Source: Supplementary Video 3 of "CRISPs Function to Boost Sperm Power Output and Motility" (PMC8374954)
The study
The authors film sperm from mice lacking Crisp1, Crisp2, Crisp4 or both Crisp1 and Crisp4, and from wild-type littermates. They extract the tail centreline in each frame to measure tail shape, beat frequency, amplitude and power dissipation, and ask what each CRISP protein does in tail movement.

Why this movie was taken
It is the representative wild-type control for the Crisp4 colony (C57BL/6N background), with no added protein. A sperm from the cauda epididymis is tethered by its head to a glass slide in low-viscosity TYH medium at 25°C, with its tail free to beat. Imaging is dark-field with a 20x objective: brightness is scattered light, with no fluorescent marker. Single panel. Recording was at 400 frames per second for 10 s, with the first 1,000 frames analysed; about half the frames in this file are repeats, so its exact timing is unsure. No clock or scale bar; mouse sperm are about 110 µm long.

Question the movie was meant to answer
How does the tail of a tethered wild-type sperm move over time, in shape, extent and regularity?

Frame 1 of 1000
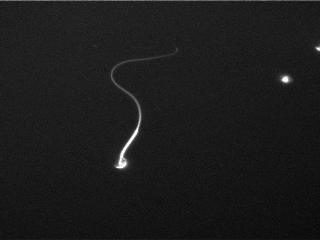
A single mouse sperm, held to the glass by its head, works here as an anchored motor: dynein arms in the tail's 9+2 axoneme burn ATP to slide microtubule doublets, and restraint at the tail base and between doublets turns sliding into bending. In sperm generally, dyneins on opposite sides of the axoneme dominate alternately, and bends travel toward the tip. The hooked head joins a midpiece that scatters light strongly, as expected from its mitochondrial sheath and thick outer dense fibres. The principal piece beyond is fainter as it tapers; in mouse sperm it carries the fibrous sheath, glycolytic enzymes and CatSper calcium channels. CRISP4 is an epididymal secretion that coats maturing sperm, and some CRISPs modulate ion channels, so this wild-type cell sets the baseline for tail movement when CRISP4 is present.

The tail is intact and apparently mid-beat. The midpiece is only gently curved, while the principal piece holds two opposite bends, the farther one tighter, before the distal tail sweeps sideways to a small hook at the tip. Opposing bends at once fit a travelling wave, with the thinner, more flexible distal tail curving most, but one frame cannot show direction, frequency or regularity. The tail's near-continuous focus suggests that bending lies mostly parallel to the glass.

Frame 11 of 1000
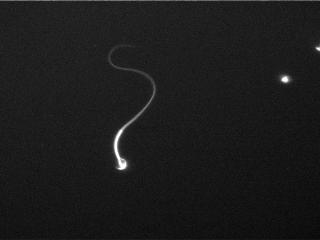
The axoneme is sending bends from base to tip, settling the direction that one frame could not show. The bend in the proximal principal piece moves outward by roughly a seventh of the tail's length and becomes more pronounced, while the opposite bend ahead of it moves about a quarter of the length into the distal tail and tightens slightly. The small hook at the tip disappears, probably as the preceding bend runs off the end.

Behind them, the midpiece develops a new bend opposite in sense to the one just ahead, spreading from a slight curve near the neck. This fits dynein dominance switching sides at the base, with the active zone then travelling along the doublets. The midpiece is therefore an active part of the wave, although its thick outer dense fibres and mitochondrial sheath probably keep its curvature broad. The head stays at its anchor, so the tail pushes fluid without carrying the cell forward, but its outline becomes more compact as the tail base swings across, so the tether probably lets it rock or roll. This is less than a full cycle, so regularity remains untested.

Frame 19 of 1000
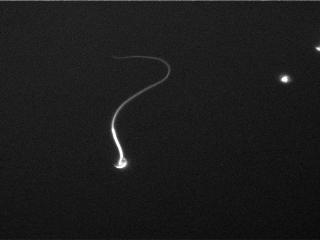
The axoneme moves the wave about another sixth of the tail's length toward the tip while preparing the next reversal at the base. The bend that formed in the midpiece now lies around the midpiece-principal piece junction and in the proximal principal piece, so active sliding continues across this structural boundary. As the bend leaves, the midpiece straightens, and a slight opposite curve appears beside the neck, probably because the opposing dyneins are becoming dominant there.

Farther out, the principal-piece bend tightens as it enters the thinner distal half, consistent with lower stiffness there. The bend ahead of it shrinks steadily and runs off the end, leaving the distal tail nearly straight and trailing sideways; the tip segment probably follows passively against viscous drag. With successive bends alternating in direction, the cell has probably completed about half a beat since the movie began, still too little to judge regularity.

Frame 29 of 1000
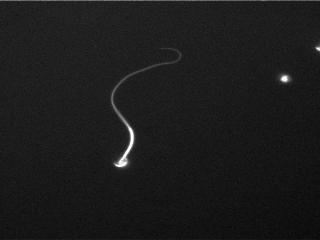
The axoneme completes the reversal at its base, and the slight curve beside the neck has become a full midpiece bend that now peaks in the distal midpiece. It is opposite in sense to the midpiece bend seen at frame 11, so the probable switch in dynein dominance has carried through. The tail base swings through about 40 degrees in projection, and the head's outline broadens as it does so. The swing is therefore probably shared between bending at the neck and rocking or rolling of the head on its tether.

The bend ahead moves from the midpiece junction fully into the principal piece, and the distal bend travels about a fifth of the tail's length, tightening into a hook near the tip. The end segment is drawn around that hook and shortens as the bend passes through it, which fits a mainly passive tip. The tail now carries three alternating bends, and its shape is approaching that of frame 1, with the cycle not quite closed. Regularity still needs a second beat for comparison.

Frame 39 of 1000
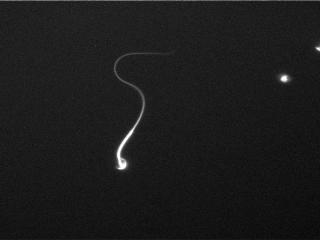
The axoneme appears to complete its first full beat and begin the next. Just before this frame, the tail regained the arrangement described at frame 1: a gently curved midpiece, two opposing principal-piece bends and a small hook at the tip. That hook has now run off the end, leaving the distal tail almost straight. This return to the starting shape is the first evidence of a regular rhythm, though one cycle cannot measure its variability, and the uncertain file timing hides the true frequency.

The midpiece bend crosses into the principal piece and moves about a quarter of the tail's length, while the bend ahead tightens distally. Beside the neck, the midpiece starts a new curve in the same sense as at frame 11, probably because dynein dominance has switched back. The head's outline becomes compact again during this reversal, as it did at frame 11, which fits a head that rocks or rolls on its tether in step with the beat.

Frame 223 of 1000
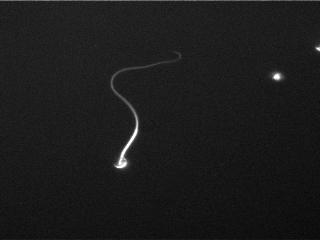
The axoneme keeps up a steady rhythm, with almost five more beats since the previous note. Each dominance switch at the neck still launches a bend of opposite sense, which crosses the midpiece and tightens distally before leaving the tip. Bend number, direction and reach are much the same as in the first beat. Most beats span roughly 34 to 38 file frames, but one, around frames 61 to 104, takes about 43 and then the usual tempo returns. ATP supply is probably adequate, and dynein switching is regular with occasional slow cycles. Nothing suggests a shift toward hyperactivation.

The midpiece pattern repeats closely from beat to beat. The distal tail varies more in hook shape and focus, probably because its flexible end also moves out of plane. The sweep is lopsided, reaching much farther to one side of the neck, perhaps from a built-in curvature bias or simply the angle of attachment.

The head alternates between compact and broad outlines as midpiece bends reverse, which supports beat-driven rocking or rolling on the tether. In free-swimming mouse sperm, each beat likewise drives an attempted roll (PMC4354980).

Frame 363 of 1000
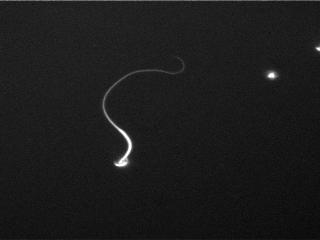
The axoneme holds the same beating state after roughly four more beats. The first beats of this stretch take about 36 file frames each, but the latest takes about 41 to 42 at the base, so the midpiece lags slightly behind its position 38 frames earlier although the distal tail nearly matches. With reach preserved, one longer beat like that around frames 61 to 104 looks like irregular dynein switching rather than ATP depletion or the onset of hyperactivation. A bend takes slightly longer than one beat to travel from neck to tip, so the next two start before it leaves, giving two or three bends along the tail.

The midpiece itself is asymmetric, curving more sharply in the sense shown now than during the opposite half-beat. The head broadens with this sharper bend and becomes compact with the other, again suggesting phase-locked rocking or rolling. Stronger sliding by one dynein set could cause the bias, but rolling could also foreshorten one bend. A brief distal kink just before this frame smooths out as the bend moves on, probably reflecting three-dimensional bending or local flexibility rather than damage.

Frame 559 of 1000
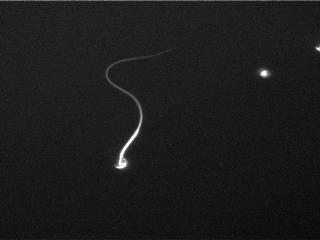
The axoneme is still in the same beating state after a little over five more beats, with alternating bends starting near the neck and travelling to the tip. The latest cycle has not quite closed after 38 file frames: both main bends sit slightly closer to the head than they did one cycle earlier. That beat takes about 38 to 40 frames against an average of 36 to 37 over this stretch, so it is ordinary beat-to-beat scatter in dynein switching rather than slowing. Sideways reach is much the same, so the cell shows no clear sign of energy failure or hyperactivation.

The midpiece keeps its bias, forming a sharper bend in one half-beat and a shallower one in the other, and the head broadens as the sharper bend forms. This persistence favours a lasting cause, such as intrinsic dynein or structural asymmetry, or the tethering angle. The distal tail curls into a small extra bend near the tip around frames 507 to 515, but shows no obvious kink in the latest beat, so such distal shapes come and go and do not look like damage. It does blur as it swings to its shorter side, fitting out-of-plane motion.

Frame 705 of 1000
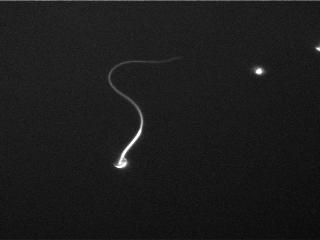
The axoneme stays in the same beating state, and about four more beats return the tail almost to its arrangement at frame 559. The bends now sit slightly earlier in the cycle, giving an average beat of about 37 file frames, and the latest cycle closes within about two frames of that. Just after frame 605 the whole tail skips ahead by roughly a sixth of a beat at once; images were probably lost there, so this is not a sudden dynein event, and the average is slightly underestimated. Sustained rhythm and reach suggest that ATP supply and dynein switching remain stable.

Variation still concentrates distally: at nearly matching beat phases, the tip carries a small hook in one cycle but trails almost straight in the next, while the midpiece pattern repeats more closely. A flexible, mainly passive end would respond most to small differences in bend timing or out-of-plane motion. The midpiece bias and its accompanying head broadening persist, so the asymmetry is not a passing fluctuation.

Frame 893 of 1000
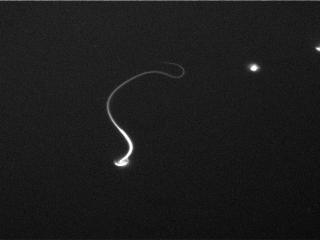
The axoneme is still in the same beating state after almost five more beats, roughly two dozen since the movie began. Alternating bends still start near the neck and tighten toward the tip, reaching about as far to each side. The latest cycle closes almost completely in 38 file frames when the whole tail is compared, with the distal hook repeating well. Around frames 763 to 781 the distal tail carried a small extra bend that then ran off, so tip variability is intermittent rather than growing.

Measured at the base, the last four beats take about 41 file frames each, against about 37 before, so switching appears to slow modestly. A brief skip just after frame 769 and the uncertain file timing weaken this reading. The preserved reach argues against marked ATP depletion.

The midpiece still bends more sharply in one half-beat, with the head broad, and more gently in the other, with it compact. The sharper bend is now roughly a tenth tighter than early in the movie, while the gentler one is nearly unchanged. In mouse sperm, CatSper-driven hyperactivation raises the time-averaged tail asymmetry from below 0.3 to above 1 radian (PMC2729922). This tail stays well below 0.3, so it is not hyperactivated. A small rise in calcium or increasing head roll could explain the modest change.

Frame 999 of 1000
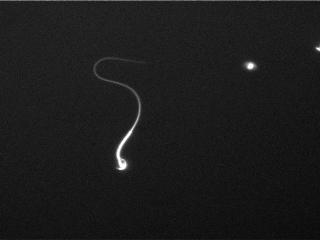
The axoneme makes almost two and a half more beats, ending nearly half a beat out of phase with frame 893. The sharper midpiece bend has moved into the principal piece, and its gentler opposite is forming beside the neck, with the head compact again. The bend ahead tightens distally while the tip trails nearly straight.

The rhythm is slower still: the last two complete beats take about 43 and 46 file frames, and the last cycle falls well short of closing after 38. Early beats mostly took 34 to 38, though uneven file timing could contribute. Reach is little changed, while the sharper midpiece bend is now almost a fifth tighter than at the start and the head flattens more with it. Modestly slower dynein switching, perhaps through ATP, calcium or cAMP-PKA signalling, would fit better than failure or hyperactivation, but the movie reports none of these signals.

Over about 26 beats, this wild-type cell keeps a base-to-tip wave with a repeatable midpiece, a more variable tip and a lopsided sweep. One cell cannot show CRISP4's contribution; that needs the knockout comparison.

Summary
Dynein arms along the axoneme of this head-tethered sperm slide the microtubule doublets, and structural restraint turns sliding into bending. Bends of alternating sense start near the neck, cross the mitochondria-rich midpiece and travel to the tip in slightly more than one beat, usually leaving two or three on the tail at once. They tighten in the thinner distal principal piece, while the end segment probably follows passively.

Frames 1-39 cover the first beat: by frame 29 a reversed midpiece bend is established, and at frame 37 the starting shape nearly returns. About 26 beats follow one another without a pause or loss of reach. Beat length averages about 37 file frames up to about frame 730, with isolated beats of about 42 near frames 61-104 and 323-365, and about 42 afterwards. The sharper midpiece bend tightens by almost a fifth over the movie. Sudden skips just after frames 605 and 769 look like breaks in the recording rather than dynein events. Sustained beating implies adequate ATP, and no hyperactivated pattern appears.

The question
This movie answers the question clearly for shape and partly for extent and regularity. The tail carries a base-to-tip wave (frames 1-39), with gentle midpiece bends and tight distal ones, and its projected sweep is lopsided. Frames 1, 223 and 705 show similar beat phases with closely matching proximal shapes but a varying tip: a small hook, a larger hook, then nearly straight. Frame 999 shows the opposite midpiece curve, a different phase. The rhythm is regular, with beat length varying by about 6% before the late slowing. Uncertain file timing and the skips prevent a secure frequency; other tethered wild-type mouse sperm beat at about 7 Hz (PMC8159377). Without a scale bar amplitude is only relative. One wild-type cell cannot reveal CRISP4's role.

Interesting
1. The head outline changes once per beat from the first beat onward, broad with one midpiece bend and compact with the other (frames 29 and 999). The tail probably rocks or rolls the head about its tether. Free-swimming mouse sperm make an attempted roll in each beat (PMC4354980). I am confident of the coupling, less so of rolling. High-speed three-dimensional imaging with head-angle tracking would separate them.

2. The midpiece bends more sharply in one sense throughout. In other tethered wild-type mouse sperm the mean midpiece shape is also curved, concave to the side away from the head's hook (PMC8159377). Unequal dynein activity, asymmetric outer dense fibres or tether angle could cause this. The projected bias is fairly certain; its cause is not. Relating bias to hook orientation across many cells, and varying calcium, would separate fixed geometry from signalling.

3. The beat seems to slow by roughly an eighth while reach is preserved. Longer beats also tend to carry a sharper midpiece bend, so the switch may come later after more bending on that side. Confidence in the slowing is low: a drifting particle also moves less per frame late in the movie, so the file timing may have changed. The original 10 s recordings, repeated with altered energy substrates or a cAMP analogue and matched for light exposure, would test energy supply and signalling.

